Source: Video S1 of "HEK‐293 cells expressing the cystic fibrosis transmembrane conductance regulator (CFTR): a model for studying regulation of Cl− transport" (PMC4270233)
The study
The authors stably transfect HEK-293 cells with the human chloride channel CFTR, tagged with EGFP at its N-terminus, and test how signalling pathways, in particular cAMP raised by forskolin, regulate it.

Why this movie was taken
It is the vehicle control (DMSO, no forskolin), to be compared with a forskolin-treated movie. Live cells were imaged by confocal microscopy at 37°C (63x oil objective). Green is EGFP-CFTR; red is wheat germ agglutinin (Alexa Fluor 594), added for 10 min before imaging to mark the plasma membrane; blue is a live nuclear dye. Single merged panel. The paper gives one image every 25 s over 10 min, which fits the 25 frames; no clock or scale bar is visible in the frames supplied. The exact moment of DMSO addition relative to the first frame is not stated.

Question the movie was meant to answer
Where is EGFP-CFTR in the cells under control conditions, and do its position and the movement of the vesicles carrying it change over time?

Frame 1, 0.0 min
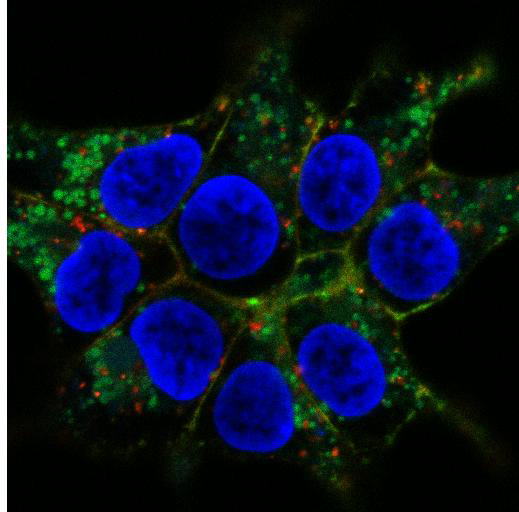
These HEK-293 cells carry a transfected human CFTR, a chloride channel gated by ATP once PKA has phosphorylated its regulatory domain. CFTR is made in the ER, matures through the Golgi and reaches the plasma membrane. In airway epithelial cells it is rapidly endocytosed and efficiently recycled (PMC3931797), so the surface pool depends on both delivery and retrieval. Forskolin raises cAMP, which could open channels already at the surface, insert more from vesicles, or both. This DMSO control shows how much the pool moves without that drive.

At this starting point, the eight or so cells in the cluster hold much of their EGFP-CFTR inside: round vesicles crowd the cytoplasm, especially in the outward-facing parts of the cells. A typical vesicle is about 7% of a nuclear diameter wide, so probably close to a micrometre, too large for a single small transport carrier. They are probably endosomes, lysosomes or other enlarged compartments, perhaps favoured by overexpression. A smaller pool overlaps wheat germ agglutinin along cell-cell borders, consistent with CFTR at or just beneath the membrane. The lectin also marks internal puncta, probably glycoproteins endocytosed since labelling began. A little over half of these contain little CFTR and roughly a fifth coincide with CFTR of similar strength, so recently internalised membrane reaches some CFTR compartments but has not filled most of them. One frame cannot show trafficking or channel activity.

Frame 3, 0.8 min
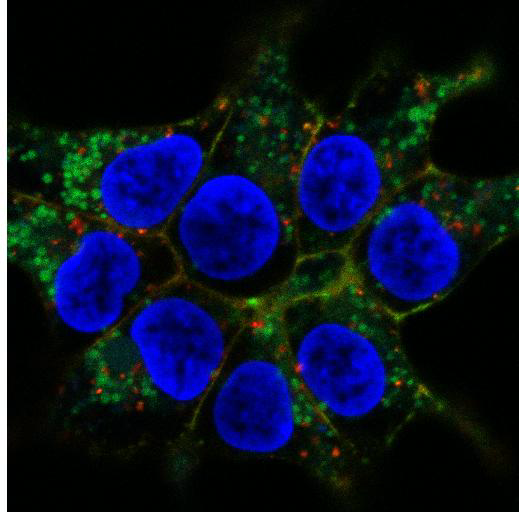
The CFTR vesicles are mobile even without forskolin, but over these 50 seconds their movement is mostly local shuffling with no shared direction. Vesicles that can be matched shift by a median of about a quarter of their own diameter; about three in ten have no match within one diameter. In the two cells whose outer cytoplasm is most crowded, some change neighbours while the clusters they belong to stay in place. Such motion probably combines jostling in the crowded cytoplasm with short motor-driven steps. A fast microtubule run could begin and end between images 25 s apart, so its absence here means little. One small vesicle on the inner side of the notched nucleus is gone by the end; it may simply have left the optical section.

CFTR along the lectin-marked borders dims by about 8% along nearly all of their length, while the lectin there stays within about 1% and matched vesicles do not dim. The nuclei keep their profiles, so a large change of depth is unlikely. A small net retrieval from the membrane would do this, but so would bleaching of the membrane pool or slight depth drift; diffuse cytoplasmic EGFP also falls by about 4%. Nothing suggests net delivery to the surface. The lectin puncta also shift locally.

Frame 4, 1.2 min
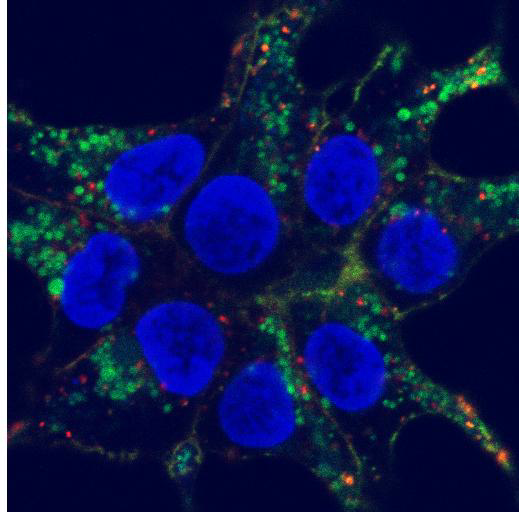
The cells have probably not moved their CFTR in these 25 seconds; the optical section has shifted to another depth. Seven of the eight nuclear profiles shrink at once, by roughly a tenth to a quarter of their area, while the central one barely changes. Borders in the middle of the cluster fade and the outer processes sharpen, which fits a plane nearer the coverslip, where HEK-293 cells spread and attach. The background of the nuclear dye also jumps at this step, so imaging settings were changed and brightness cannot be compared with the earlier images. The fading borders therefore do not show CFTR leaving the membrane, nor do the crowded processes show vesicles arriving there. The large vesicle now bright beside the notched nucleus was probably above or below the earlier plane.

This new level does show that the CFTR compartments extend far into the processes and lie against the nuclear margins, so the intracellular pool fills much of the cell's depth. Near several process tips, lectin puncta overlap or closely adjoin CFTR signal, and about a quarter of the internal puncta now coincide with CFTR of similar strength. That could mean shared endosomes, or simply membrane and vesicles too close to resolve in thin processes.

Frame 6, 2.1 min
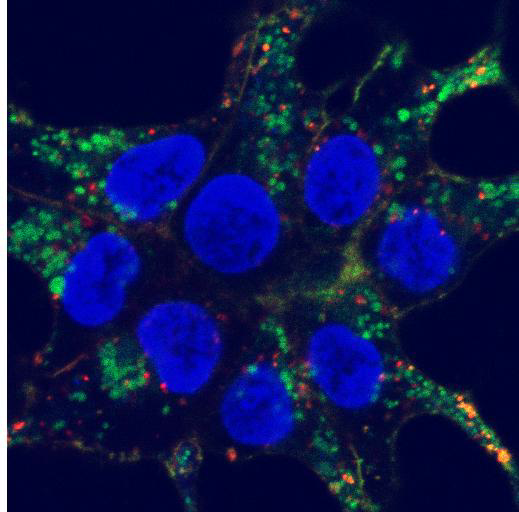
The CFTR pool keeps shuffling locally, with no net move toward the surface. The first 25 seconds bring little change. The larger differences come in the next 25 and are strongest in the lower cells, whose nuclei shrink slightly in profile while CFTR and lectin spots appear over or against them. The upper nuclei barely change, so the optical plane probably shifted again, or these cells moved slightly in depth. Spots overlying a nucleus are most likely in the thin cytoplasm above or below it, not inside.

The row of CFTR vesicles squeezed between the lowest nucleus and its neighbour breaks up, and lectin puncta appear beside it as the nearby border fades. Because this coincides with the nuclear change, it is not good evidence of retrieval from the membrane. In the long lower-right process, overlap of lectin and CFTR looks more extensive, keeping shared endosomes possible, but membrane and vesicles remain hard to resolve there.

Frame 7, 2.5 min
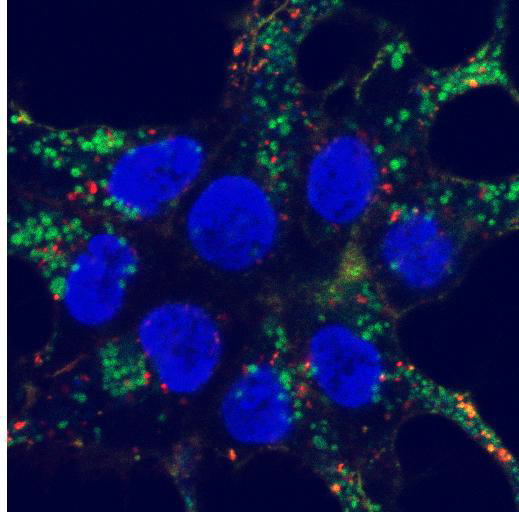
The CFTR pool again shows no net move to the surface. This time the upper cells change most: their nuclei shrink in profile by about a tenth to a quarter of their area, CFTR vesicles appear over the nuclear margins, and the border between the two right-hand nuclei fades. The lower nuclei shrink too, but by less than a tenth. Confocal images are built line by line, so the focus probably shifted partway through the previous image. That explains the lower-cell changes at 2.1 min better than movement of those cells. The faded border and the bright vesicle lost from the upper-right cell are therefore not evidence of retrieval or transport.

The lower cells, where depth changed less, give the cleaner test. The CFTR cluster beside the lower-left nucleus keeps its place and much of its arrangement for 25 seconds, so many of these large compartments are probably crowded or tethered. In the lower-right process, overlapping CFTR and lectin spots also persist, which makes chance passing less likely, but does not separate shared endosomes from vesicles close to membrane.

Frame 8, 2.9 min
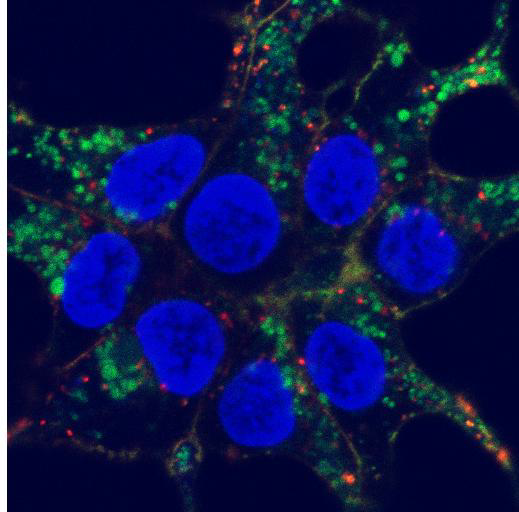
The cells again show no net CFTR traffic; the optical section has moved back toward the widest part of the nuclei. All eight nuclear profiles enlarge together, most CFTR vesicles overlying them disappear, and borders sharpen between several cell pairs at once. Simultaneous membrane insertion would not enlarge nuclei, so the earlier fading of borders was indeed a focus effect. Whether the previous plane lay below or above this one is less certain than I suggested at 1.2 min, since several thin processes are also sharper now.

At this level, CFTR overlaps lectin along the central borders and around a small rounded profile between the lowest cells, probably a process cut across, with CFTR vesicles inside. A pool at or near the membrane therefore persists without forskolin. The cluster beside the lower-left nucleus looks rearranged, but much of that may be a different slice. Its position holds, as does the large compartment against the notched nucleus, again suggesting crowding or tethering.

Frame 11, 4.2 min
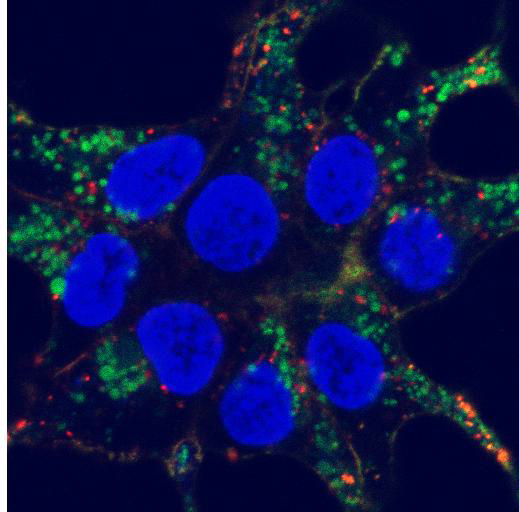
The CFTR pool stays local over these 75 seconds, with no net move to or from the surface. Most nuclear profiles shrink slightly and the notch returns to the left-hand nucleus, so the optical section is probably drifting in depth again, more gradually this time. The weaker border below the central nucleus therefore does not show membrane retrieval.

The slower drift lets some compartments be followed. The CFTR vesicles between the lowest nucleus and its right-hand neighbour shift within their row, but the row persists, so its breakup at 2.1 min was probably a change of slice rather than dispersal. The cluster beside the lower-left nucleus keeps its arc around a faint, diffuse EGFP patch, perhaps an ER or Golgi pool or out-of-focus vesicles. Lectin puncta appear next to the row and beside the large compartment at the notched nucleus, without clearly filling either. Close contact could reflect endosomes meeting, but the drift could equally have brought them into view.

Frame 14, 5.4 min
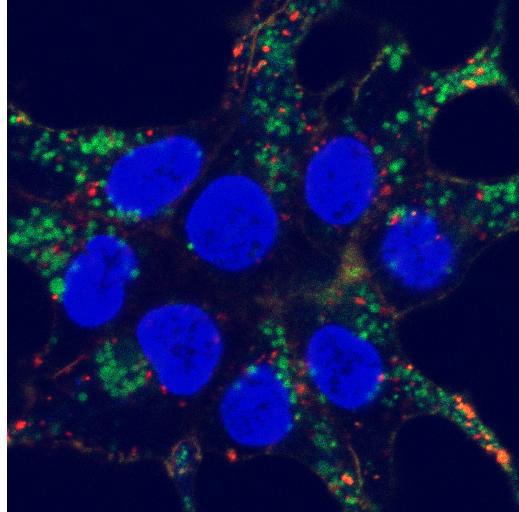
The CFTR pool still shows no net move toward or away from the surface, but one vesicle stands out. The central cell has almost no CFTR on the side of its nucleus facing the notched one; a dim vesicle appears there at the nuclear margin at 5.0 min and is brighter, just outside the margin, 25 seconds later. It may have slipped around the nucleus through the thin cytoplasm, possibly pulled by a motor.

The slow depth drift could also have revealed it: nuclear profiles shrink slightly, a vesicle brightens beside the notched nucleus, and another fades under the upper-left one. One such arrival is not a trend.

Elsewhere, the arc beside the lower-left nucleus, the large compartment at the notched nucleus and the lectin-overlapping spots in the lower-right process hold their places. Persistence over several minutes strengthens the case that most of these compartments are confined, while small ones may move more freely.

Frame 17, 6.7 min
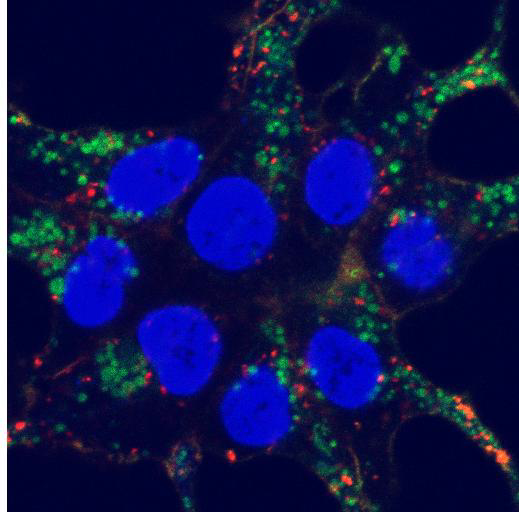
The CFTR pool again makes no net move toward the surface, but the lone vesicle beside the central nucleus fades out. At 5.8 min a faint remnant with less than a third of its signal is still in the same place, and by 6.2 min it is lost in the background. Fading in place suggests that it left mainly in depth, either by moving above or below the section or because the slow drift carried the section past it. CFTR vesicles at the margins of the two neighbouring nuclei stay, and the central nucleus shrinks by only about 3%, so some movement of its own is likely. Fusion or bleaching cannot be excluded, and one such vesicle is weak evidence that small vesicles are more mobile than large, clustered ones.

The larger groups hold: the arc beside the lower-left nucleus, the compartment at the notched nucleus and the packed processes keep their places while members shuffle. Lectin puncta become clearer within the left-hand cluster and above the lowest nucleus, next to CFTR vesicles rather than filling them; depth drift could have revealed these. CFTR along the borders dims by about 8% while matched vesicles lose about 2%. Diffuse EGFP falls by a similar 6 to 7%, so bleaching or drift explains this at least as well as retrieval.

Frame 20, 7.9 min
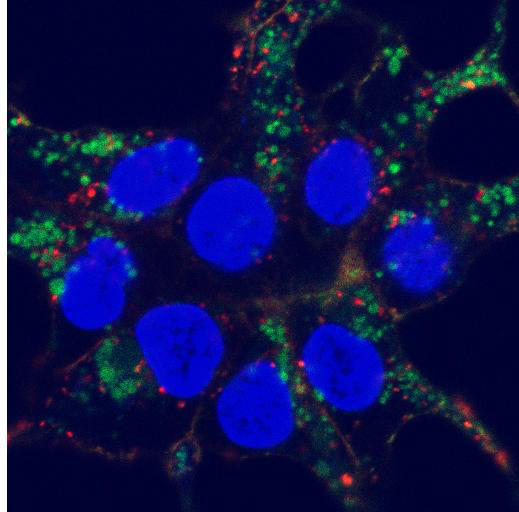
The CFTR vesicles mostly stay in place, and at 7.5 to 7.9 min the optical section shifts. For the 50 seconds before that, depth drifts only slightly and the vesicles between the two lowest nuclei barely change neighbours. Across the cells, vesicles that can be matched shift by a median of about a sixth of their diameter over those 50 seconds, and lectin puncta by still less. That supports large compartments being confined, by crowding or tethering, rather than travelling to the surface. CFTR at the borders dims by about 8% over the same time and diffuse EGFP by about 5%, so bleaching or drift is more likely than retrieval alone.

Then the lower nuclei enlarge, most CFTR and lectin spots over them vanish, and the border below the central cell sharpens, while the upper cells hardly change. The notched nucleus widens only in its lower part, which fits focus moving partway through a scan, toward the nuclei's widest level. The sharper border, with both CFTR and lectin, is therefore not new insertion.

In the lower-right process lectin and CFTR dim and blur together as the process leaves focus. Their spatial correlation hardly changes, so this says nothing for or against shared endosomes.

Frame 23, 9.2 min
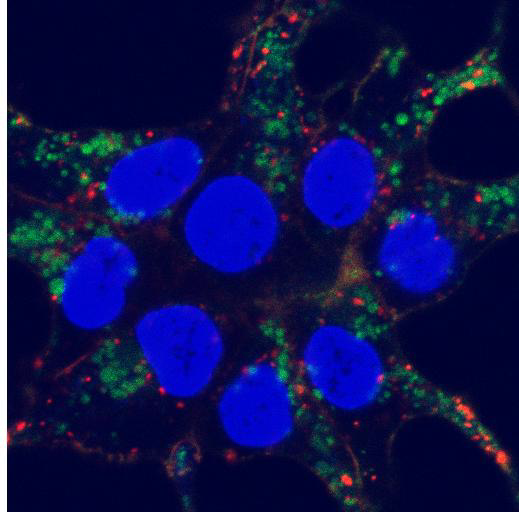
The CFTR pool again makes no net move to the surface; most of the change comes in the first 25 seconds, when the upper cells are caught at a different depth. Their nuclear profiles enlarge and several neighbouring CFTR vesicles dim or vanish, completing the focus shift inferred at 7.9 min. The lower nuclei shrink by 4 to 8%, spots return over the lowest one, and its border with the central cell fades. In the lower-right process the lectin comes back nearly to its level before the shift, whereas CFTR recovers less, so the patches now look more purely lectin. That fits general dimming of EGFP, though loss of CFTR from those spots is possible.

After that, depth is well matched. In the upper-right cell, the large bright vesicle in the process and the pair beside the nucleus hold their places and spacing. Matched CFTR vesicles throughout the cluster shift by a median of only about a seventh of their diameter in 50 seconds. The fine grain differs from image to image, so these are fresh images and the stillness is real, which again suggests confinement by crowding or tethering. Fast runs between images could still be missed.

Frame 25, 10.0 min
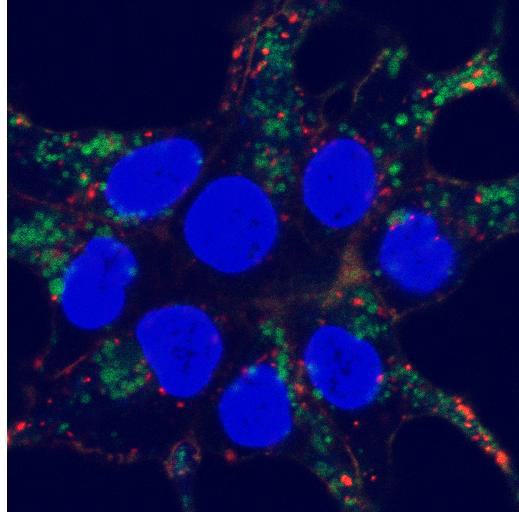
The CFTR vesicles go on making only very small movements over these last 50 seconds, at a steady depth. Vesicles that can be matched shift by a median of about an eighth of their diameter and lectin puncta by less, while the row between the lowest nuclei and the pair beside the upper-right nucleus keep their places. These are separate images, not repeats, so they add to the case for crowding or tethering. Depth drift had exaggerated some of the shuffling seen earlier. The cells may also have become quieter, but nothing here shows why.

EGFP dims slightly everywhere: by about 6% along the borders, 5% in matched vesicles and 3% in the diffuse pool, with the lectin steady. Bleaching is the simplest reading.

Over the whole control, EGFP-CFTR stays largely in crowded intracellular compartments, with a smaller pool overlapping lectin at or near cell borders. Vesicles jostle locally and no net gain appears at the surface. The border pool loses signal faster than the vesicles, so modest net retrieval alongside bleaching cannot be excluded. That is the baseline for forskolin: a sustained, directed shift toward the membrane would stand out, whereas balanced insertion and retrieval, fast runs and channel gating remain invisible here.

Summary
These HEK-293 cells make EGFP-CFTR, a chloride channel that is gated by ATP after PKA phosphorylation. Its surface pool depends on delivery, endocytosis and recycling, and this control shows the system without forskolin. At 0.0 min most CFTR fills vesicle-like compartments, many probably around a micrometre wide, crowded into the outward-facing cytoplasm and processes. A smaller pool overlaps lectin along cell borders.

Vesicles shuffle locally, but their groups persist. Those that can be matched shift by a median of about a quarter of their diameter in the first 50 seconds and about an eighth in the last 50. The compartment at the notched nucleus and the arc beside the lower-left nucleus keep their places from 2.1 to 10.0 min, which suggests crowding or tethering. One small vesicle appears beside the central nucleus at 5.0 min, peaks at 5.4 min and fades in place by 6.2 min, so it probably passed through the section in depth.

Nuclear profiles and borders change together around 1.2–2.9, 7.9 and 8.3 min, with slow drift between that shrinks the nuclear profiles by 10–30% from 2.9 to 7.5 min. These are focus changes, not trafficking. From 8.3 to 10.0 min depth is steady and the images are separate, so the stillness there is real.

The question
The movie answers this partly. EGFP-CFTR is mainly intracellular under control conditions, and its signal at cell borders fits a smaller pool at or just beneath the membrane (0.0 and 2.9 min). The vesicles move, mostly by small local rearrangements without a shared direction. The best depth-matched stretches, 0.0–0.8 and 8.3–10.0 min, show no net gain at the surface.

In those stretches CFTR at the borders dims, by about 8% and 10%, while lectin there stays within about 2% and matched vesicles lose about 0% and 6%. The paper's second movie shows similar border dimming, about 9% over its last 100 seconds, which favours bleaching over an effect special to this control. Modest net retrieval is not excluded. The large drop in border signal at 1.2 min is a depth change and does not show retrieval.

Depth drift and 25-second sampling leave speeds, fast runs and balanced insertion and retrieval unresolved. Channel activity is not measured.

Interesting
Many large CFTR compartments look filled rather than ringed. CFTR's N-terminus faces the cytosol, so EGFP only on an outer membrane should form a ring if these vesicles are large enough to resolve. They could be multivesicular endosomes or clusters of smaller vesicles, although blur in depth could fill a ring. Confidence is low to moderate; super-resolution or correlative electron microscopy with CD63 and LAMP1 would test it.

Internal lectin puncta overlap CFTR only partly, and less with time: roughly a quarter coincide with CFTR of similar strength at 1.2–2.9 min, but under a tenth by 10.0 min. EGFP dimming and depth changes contribute, or internalised glycoproteins may be sorted away from CFTR. Confidence is moderate for the trend and low for its cause. A lectin pulse-chase with Rab5, Rab7 and Rab11 markers, imaged in three dimensions with a bleaching control, would test it.

CFTR compartments favour the outward side of several cells, leaving the cluster's interior sparse. Contacts may orient the centrosome and trafficking organelles, or there may simply be more cytoplasm outside. Confidence is moderate for the pattern. Centrosome and Golgi labelling, cytoplasmic volume measurements and cadherin disruption would separate these.

